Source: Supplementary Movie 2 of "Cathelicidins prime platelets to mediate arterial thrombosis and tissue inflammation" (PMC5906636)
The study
The authors ask whether cathelicidins (LL-37 in humans, CRAMP in mice), antimicrobial peptides found in neutrophils and other leukocytes, act on platelets, and what role they play in arterial thrombosis and tissue inflammation.

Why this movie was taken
It is the control half of a pair; the companion movie uses labelled CRAMP. A wild-type mouse was given a scrambled version of the peptide tagged with 5-FAM (green) intravenously, shortly before ferric chloride was applied to the outside of the exposed carotid artery to injure it. Platelets were labelled in vivo with a non-blocking DyLight649 anti-GPIb antibody (red). Single-panel, two-colour intravital epifluorescence time-lapse. The printed clock runs from 04:00 to 07:20 min; the legend gives the period as 4 to 7 min after injury. Scale bar 200 µm according to the movie legend (the matching figure legend says 500 µm, so the scale is uncertain).

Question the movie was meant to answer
Where, if anywhere, does the green peptide signal appear relative to the red platelet signal over this period?

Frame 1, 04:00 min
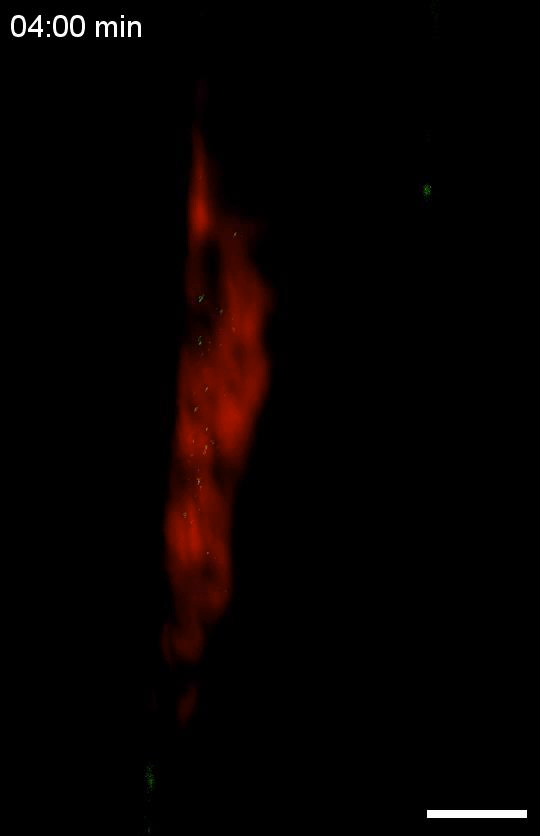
Platelets have already built a long deposit in the injured carotid artery. In a healthy artery they circulate without sticking, because intact endothelium keeps them from the matrix beneath and releases nitric oxide and prostacyclin. From other work, ferric chloride diffusing through the wall damages the endothelium by oxidation. Platelets then tether through GPIb to von Willebrand factor, activate, and bind one another through integrin αIIbβ3 and fibrinogen, with red cells and thrombin contributing.

At 4 min the anti-GPIb label shows an elongated, streaky mass with darker gaps and tapering ends, plus a small separate patch beyond one end. Its unevenness suggests aggregates of differing thickness rather than a uniform plug, although out-of-focus light blurs their edges. Neither the vessel wall nor flow is labelled, so this frame cannot show whether the artery is still open.

The scrambled peptide keeps CRAMP's amino acid composition but not its sequence, so it tests whether dye, charge or trapping alone would mark the thrombus. So far 5-FAM signal is limited to pinpoint specks over the platelets and two faint spots away from them. The specks could be trapped peptide, a few labelled cells or background; they do not trace the platelet mass.

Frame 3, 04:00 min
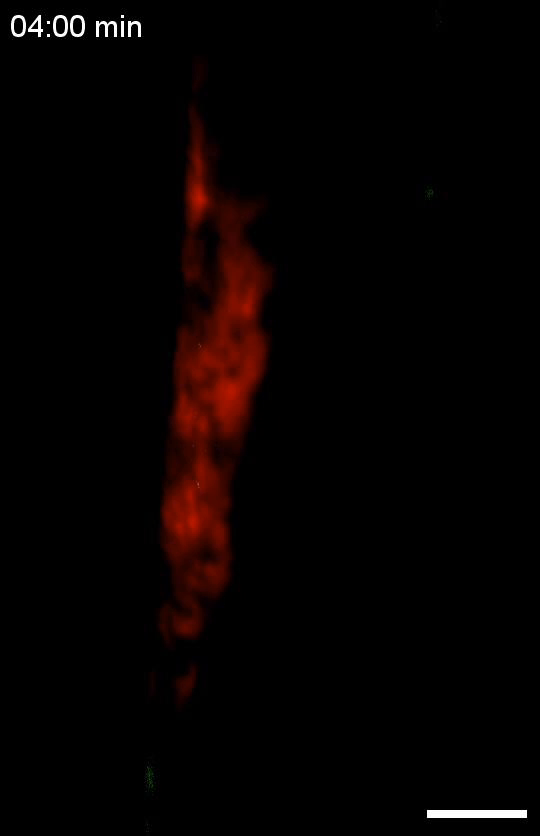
The thrombus holds together and does not visibly grow in this interval, during which the printed clock does not advance. The whole platelet deposit, including its small separate patch, is displaced one way along the vessel axis and then back past its starting position, keeping its outline. This is probably the artery moving with heartbeat or breathing, and it suggests that the platelets are anchored to the wall or to one another firmly enough to move as one body. The finer mottling within the mass comes with sharper focus, so it is not evidence of new aggregation.

The scrambled peptide still shows no build-up on platelets: most specks disappear, and the two remote spots fade too. The specks that persist hold nearly the same positions as the platelets shift past them, moving only slightly and in step with the remote spots. That weakens my earlier suggestion of peptide trapped in the thrombus and favours background or surface signal, although sequential capture of the two channels could also separate their movements.

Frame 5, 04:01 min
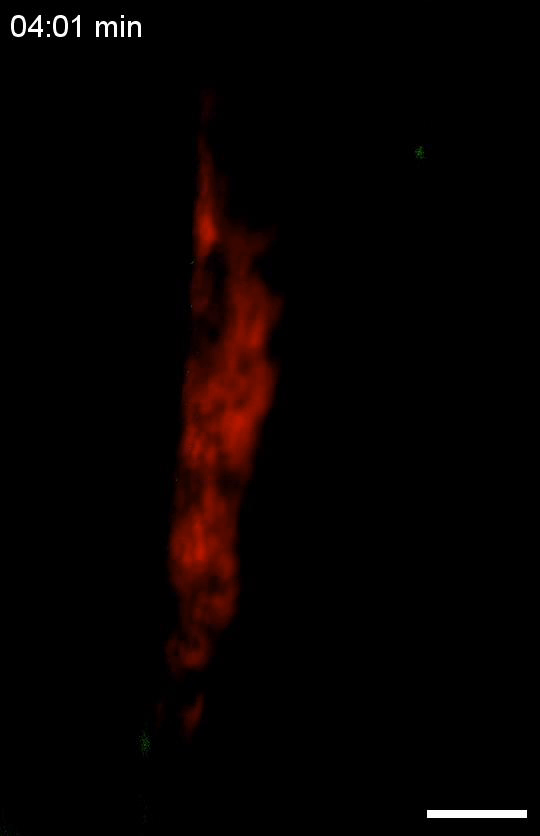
The thrombus stays one coherent body, with no visible growth or loss of platelets. Over this second the whole platelet mass, with its gaps and separate patch, first shifts along the vessel and then stays almost still, as expected of anchored platelets on an artery moved by pulse or breathing.

The two remote 5-FAM spots hold their places during that shift, then jump the opposite way by a similar distance, and two of the faint specks near the thrombus edge jump with them. This corrects my earlier reading that they barely move: they probably sit in or on the moving tissue rather than in the optics. The opposite motion probably means that the two channels were captured at different phases of the tissue's movement, so the specks cannot be assigned to particular platelets.

The main result survives that misregistration: several specks appear briefly and fade, and nowhere does the scrambled peptide form a thrombus-shaped signal, even a displaced one.

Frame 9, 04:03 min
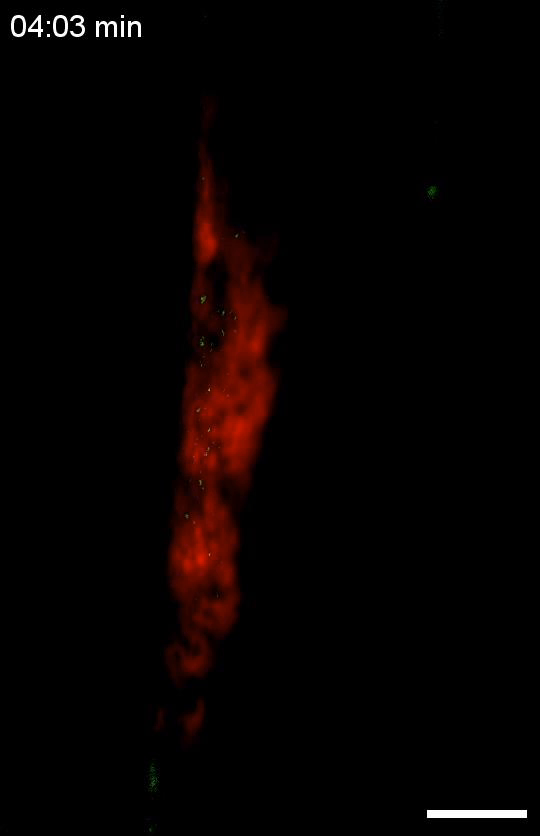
The thrombus stays anchored, with no visible growth or shedding. The platelet mass swings along the vessel axis and back as one body, its gaps and separate patch intact, and its mottling sharpens and blurs with focus.

The scrambled-peptide channel is more informative. A chain of pinpoint 5-FAM specks appears along one flank of the thrombus, vanishes, and returns in nearly the same arrangement within about a second. Circulating labelled leukocytes or peptide binding and releasing would be unlikely to restore the same pattern. The upper remote spot brightens and dims with the specks, so they are probably fixed sources in the wall or on its surface that the tissue's motion carries in and out of focus. This corrects my earlier description of specks appearing briefly, which suggested separate transient sources.

Autofluorescent material or locally retained peptide could produce them. They still do not fill or outline the platelet mass, so there is no sign of general binding to platelets.

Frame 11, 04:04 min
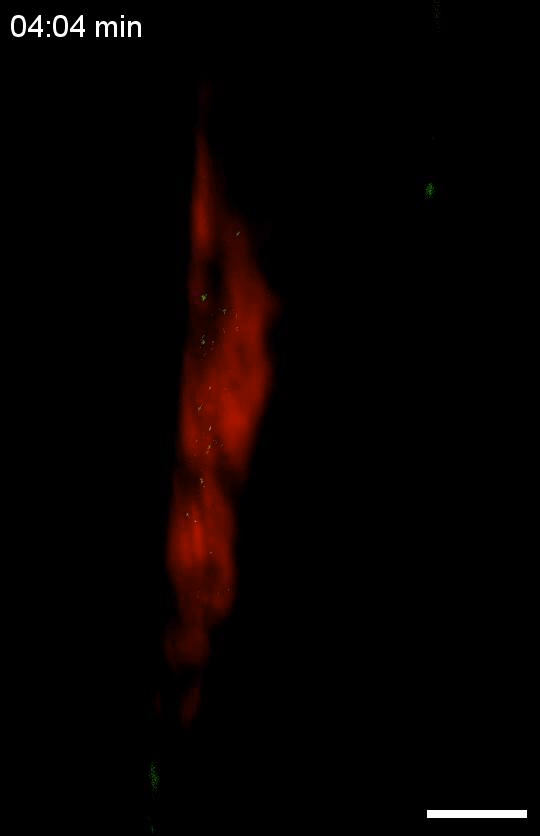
The thrombus remains one anchored body, with no visible growth or shedding. The platelet mass shifts a short way along the vessel and stays close to that new position, its gaps and separate patch still recognisable. Its mottling smears out, which reflects defocus or motion blur rather than platelets packing together.

The 5-FAM specks vanish again and return within about a second in nearly the same chain. While they are gone, both remote spots are displaced along the vessel axis, and they come back to their former places as the specks reappear. This strengthens the case for fixed sources that pulse or breathing carries in and out of focus, rather than peptide binding and releasing. The specks are now sharp over blurred platelets, so they either lie at another depth or were captured at a different phase of the motion.

Whether they are retained peptide or autofluorescence remains open, but the scrambled peptide still shows no general accumulation on the platelets.

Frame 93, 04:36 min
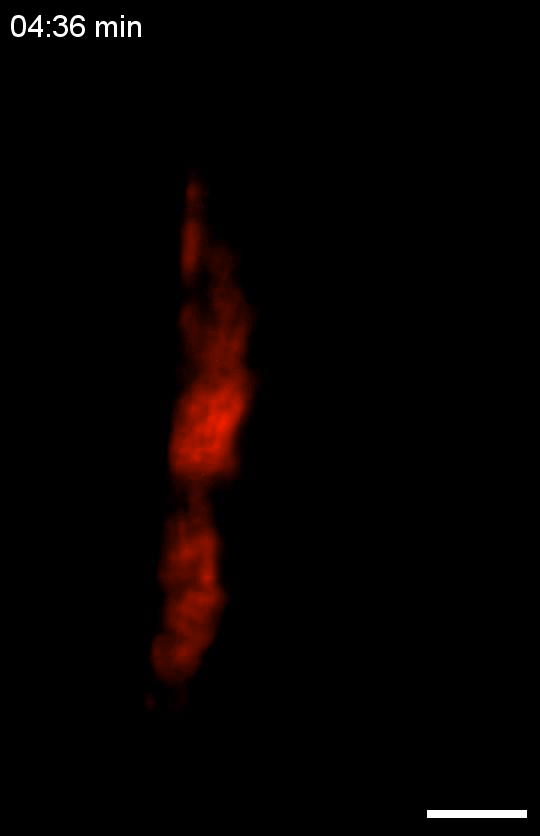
Flow is stripping loosely held platelets from the thrombus's irregular flank, while a dense block forms in its middle. Much of the mass's narrowing, however, is not slow remodelling: within one frame just after 04:04 the image defocuses and the platelet-covered area falls by about a third, and when sharp texture returns at about 04:09 the upper half is already thin and the neck already sparse. A lasting change in focal plane probably explains much of that step.

Later changes occur with sharp texture present, so they are better evidence. From about 04:11 the middle block becomes denser and the neck loses further platelet signal. A small lump creeps along the lower segment's irregular flank toward its far end and is gone by about 04:34. A projection beside the dense block then slides the same way and disappears within about a second. These are probably small aggregates pushed along by flow and shed, which would mean the lumen was still open and suggests flow toward the lower end. Contraction by activated platelets may be compacting the block.

The scrambled peptide still does not mark the thrombus, even its dense block. Sparse 5-FAM specks flicker over it until this moment, but both remote spots vanished with the focal step, so focus rather than bleaching or washout best explains their loss.

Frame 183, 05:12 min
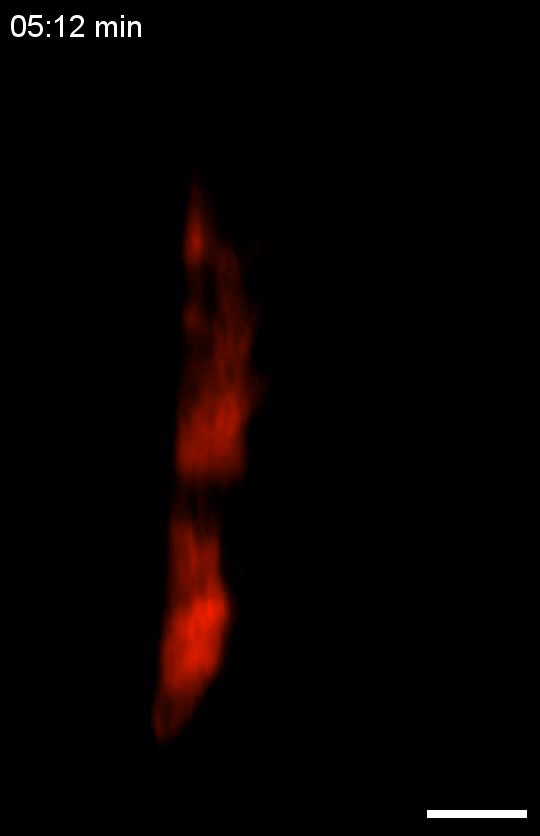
The thrombus is gaining platelets in its lower segment while its middle thins. Over about half a minute the anti-GPIb signal in the lower segment's far half rises by about three quarters, and its rounded end becomes a tapering tip reaching some 50 image pixels (about 100 µm by the movie legend's bar) into the area of tiny separate patches. The middle block dims by about a tenth, and the neck falls to about a third of its earlier signal.

These differences persist through many cycles of vessel motion, and the opposite trends rule out bleaching as the whole cause, though a tilt through focus could contribute. Platelet material also visibly moves: just before 05:08 a lump travels along the lower segment's irregular flank toward the tip, about 50 µm or more in under two seconds, and then disappears; other small lumps appear briefly on the block and upper flank. All those that can be followed move the same way. Flow therefore probably runs toward the lower end, still reaches this surface, and sheds aggregates or carries them downstream. This is far slower than free carotid blood, so the lump was dragged along the surface rather than floating. Whether such material built the tip is not visible. The block's dimming weakens my suggestion that it was a compacting, stable core.

The scrambled peptide gives no 5-FAM signal over the newly dense region. One bright pinpoint near the irregular flank lasts only about a second.

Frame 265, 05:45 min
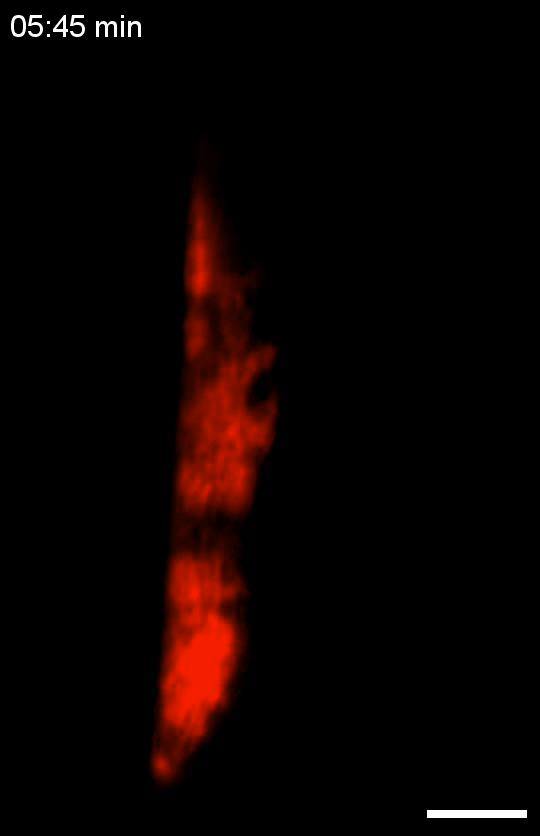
The thrombus has entered sustained net growth: over about half a minute total anti-GPIb signal rises nearly twofold, and every segment gains. The lower segment stays densest, and part of its core saturates, so further thickening there would be hidden. The middle block gains almost as much and reverses its earlier dimming, producing a forked projection around a dark gap. The upper tip brightens and lengthens, while the lower tip, now ending in a compact knob, barely advances. A brief defocus at about 05:21 interrupts the series, but the rise continues before and after it, so focus cannot explain it alone.

Probably, activated platelets are recruiting others by releasing ADP and thromboxane, with integrin bridges holding them. The new projection survives several seconds, unlike the one lost earlier, so deposition now outpaces shedding. The neck stays sparse, so growth is uneven.

The scrambled peptide still does not mark the platelets, even where they are densest, which argues further against nonspecific trapping. Between about 05:18 and 05:31, however, 5-FAM flashes on elsewhere: the upper remote spot returns, a dotted line appears beyond the upper tip in line with the straight flank, and a parallel streak appears opposite. They then vanish within one frame as platelet texture sharpens. That fits fixed marks along the artery's two edges, at another depth from the platelets in focus, rather than peptide arriving and leaving.

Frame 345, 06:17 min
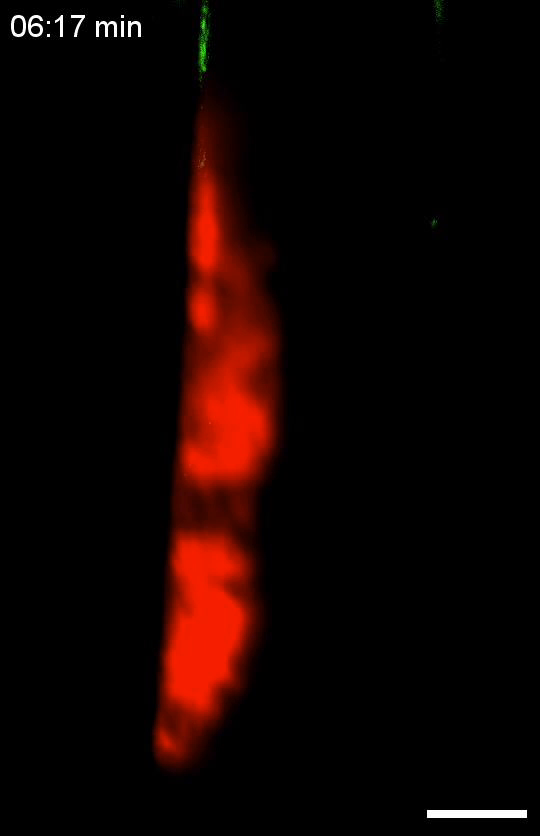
The thrombus keeps growing and fills in. Over about half a minute, anti-GPIb signal saturates across much of the middle block as well as the lower segment, platelets occupy the forked projection's dark gap, and the upper tip lengthens. These changes persist through the motion cycle, so platelets are probably still being recruited from flowing blood. A focus shift contributes to the appearance: the image blurs at about 06:05 and fine texture does not fully return. Even the neck brightens, although it remains the sparsest region.

The 5-FAM marks seen briefly half a minute ago come back with this refocusing: a streak beyond the upper tip, in line with the thrombus's straight flank, a fainter parallel streak opposite, and the upper remote spot, which lies on the opposite streak's line. From about 06:08 they stay in view for most of each motion cycle. They are probably the artery's two edges, carrying retained peptide or autofluorescence. They lie about 0.47 mm apart by the movie legend's 200 µm bar, close to the mouse carotid's measured 0.38 to 0.48 mm (PMC11272658); a 500 µm bar would make the vessel far too wide. If so, the thrombus lies against one wall and spans roughly 40% of the projected vessel width. The streaks sit where platelets are scarce, while the dense mass remains essentially unmarked, so there is still no detectable platelet binding.

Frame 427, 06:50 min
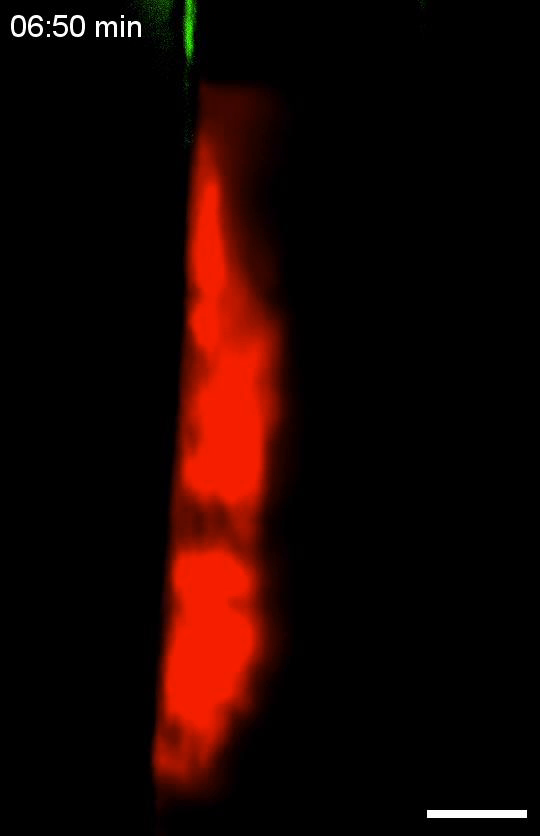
The thrombus keeps filling in by joining platelet deposits that were separate. Over about half a minute, the flank streaks have merged with each other and with the middle block into an almost continuous saturated column. The lower segment has widened slightly, and its tip has lengthened. These gains persist through the motion cycle, so recruitment from flowing blood probably continues, although focus may add to the brightening. The striated neck remains sparse, so platelets still do not bridge it densely.

Faint platelet signal now broadens the upper end, reaching away from the wall toward the lumen, but it stops along a straight transverse edge. That edge moves with the tissue and has held its place relative to the rest of the thrombus since about 06:40, after the upper end had been advancing. Platelets have probably reached the border of the ferric chloride injury, beyond which intact endothelium gives them nothing to hold; in this model the border of the injured area can be easy to see (PMC4116643). Something covering the artery is another possibility.

Beyond that edge, the 5-FAM streak is stronger and has a haze on its outer side. This fits retained peptide or autofluorescence in the wall or surrounding tissue. The scrambled peptide still does not detectably mark the dense platelets.

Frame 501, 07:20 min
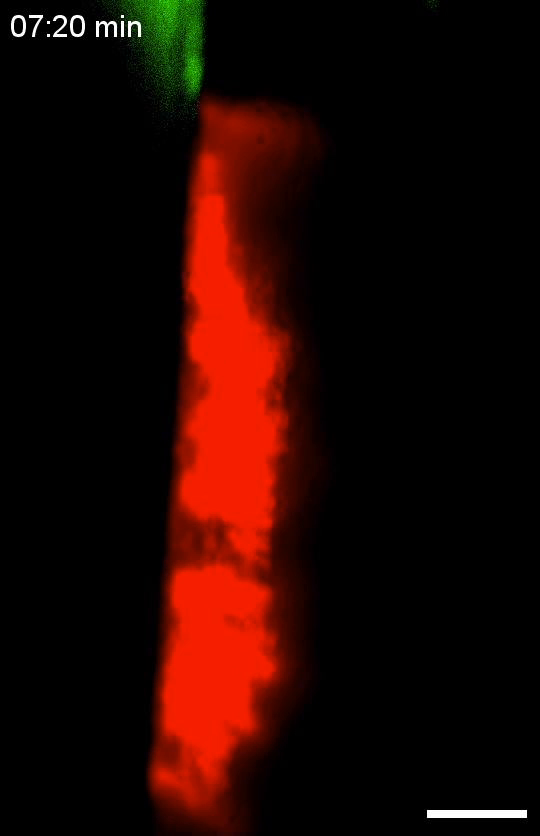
The thrombus keeps thickening, and mostly toward one side. Over half a minute, the platelet column has widened on its irregular flank, where a dim anti-GPIb fringe also reaches further out, while the straight flank has barely moved. Platelets now extend from the middle block into the neck along that irregular side, almost reaching the lower segment. These gains survive both sharp and blurred phases of the vessel's motion. Flowing blood is therefore probably still delivering platelets to the lumen-facing surface, with the straight flank resting against the wall, although neither lumen nor flow is labelled.

The dim upper end has brightened and extended toward the opposite wall, and its edge now curves, but it has not advanced along the vessel. That fits a border of injured wall that platelets fill up to; a covering or a fold in the wall remains possible.

The 5-FAM signal has spread into a broad haze outside the line of the straight flank, ending near where platelets begin. Over the same half minute the opposite edge's streak has nearly faded and the remote spot has gone. Opposite trends at the two edges suggest that a tilt or focus shift contributes, rather than peptide rising throughout the tissue; local leakage or autofluorescence in the wall or surrounding tissue could add to the haze. To the end of the movie, the scrambled peptide shows no detectable accumulation on the growing thrombus.

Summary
In an injured artery, platelets tether to exposed wall, activate and recruit others. This explains the growth seen here, although adhesion, activation and flow are not labelled. At 04:00 a long, patchy anti-GPIb deposit already lined part of the carotid, and it moved with the tissue as one anchored body. Just after 04:04 a one-frame defocus cut the platelet area by about a third, so much of the narrower, segmented look at 04:36 reflects focus. Until about 05:10 total platelet signal hardly changed: lumps crept along the irregular flank toward the lower end and were lost, while the lower segment gained and the neck thinned. From about 05:15 growth was sustained, and total displayed signal rose more than fivefold between 05:12 and 07:20. By 06:17 dense platelets filled much of the middle block, and by 06:50 the upper deposits had joined it. At 07:20 the thrombus was still thickening on its irregular flank, with its straight flank probably against the wall. Saturation hides later thickening, and whether the artery occluded cannot be judged. The scrambled peptide never visibly followed this growth.

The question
The 5-FAM scrambled peptide shows no detectable general accumulation on platelets. From 04:00 to 04:04 it appears as pinpoint specks over the thrombus and two remote spots; specks flicker until about 04:36. From 05:18 to 05:31, and lastingly from 06:08, streaks mark what are probably the artery's two edges, mostly beyond the upper platelets. At 07:20 a haze lies outside the straight flank. At the sampled times, distinct signal covers no more than about 0.3% of the platelet area; the same measure gives 23 to 42% in the companion CRAMP movie.

The movie answers clearly that there is no thrombus-shaped signal, but only partly what the specks and haze are. Weak binding below detection remains possible, and no circulating signal confirms peptide availability. The companion contrast supports sequence-dependent binding, but needs matched dose, exposure and display scaling in more than one animal per peptide.

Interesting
First, the thrombus lengthens at both ends, and not steadily. With tissue drift removed, the lower end advances about 100 µm between 04:36 and 05:20 (200 µm bar), slows, then resumes; the upper end stays put until about 05:15, then advances about 300 µm before stopping at a transverse edge by about 06:40. The fixed kymograph line mixes this with early tissue drift. The stop may mark the border of injured wall. I am confident of net extension, less so of exact lengths because brightening moves any threshold; labelling endothelial damage would test the border.

Second, small platelet lumps slide along the irregular flank toward the lower end before disappearing, most clearly just before 05:08. This suggests flow in that direction and an open lumen during the early balance of gain and loss. I am fairly confident of the movement, less of embolisation; flow tracers and faster imaging would test it. The neck that stays sparse between dense deposits could mark less injured wall or local shear.

Third, the 5-FAM marks come and go with focus. The streaks lie about 0.47 mm apart, near the mouse carotid's diameter (PMC11272658), which supports the 200 µm bar and an origin in the vessel's edges. The late haze grows on one side while the opposite streak fades, so tilt or focus probably contributes alongside leakage, retained peptide or autofluorescence. My confidence in its source is low; dye-only, no-peptide and uninjured controls, plus vessel sections, would test this.

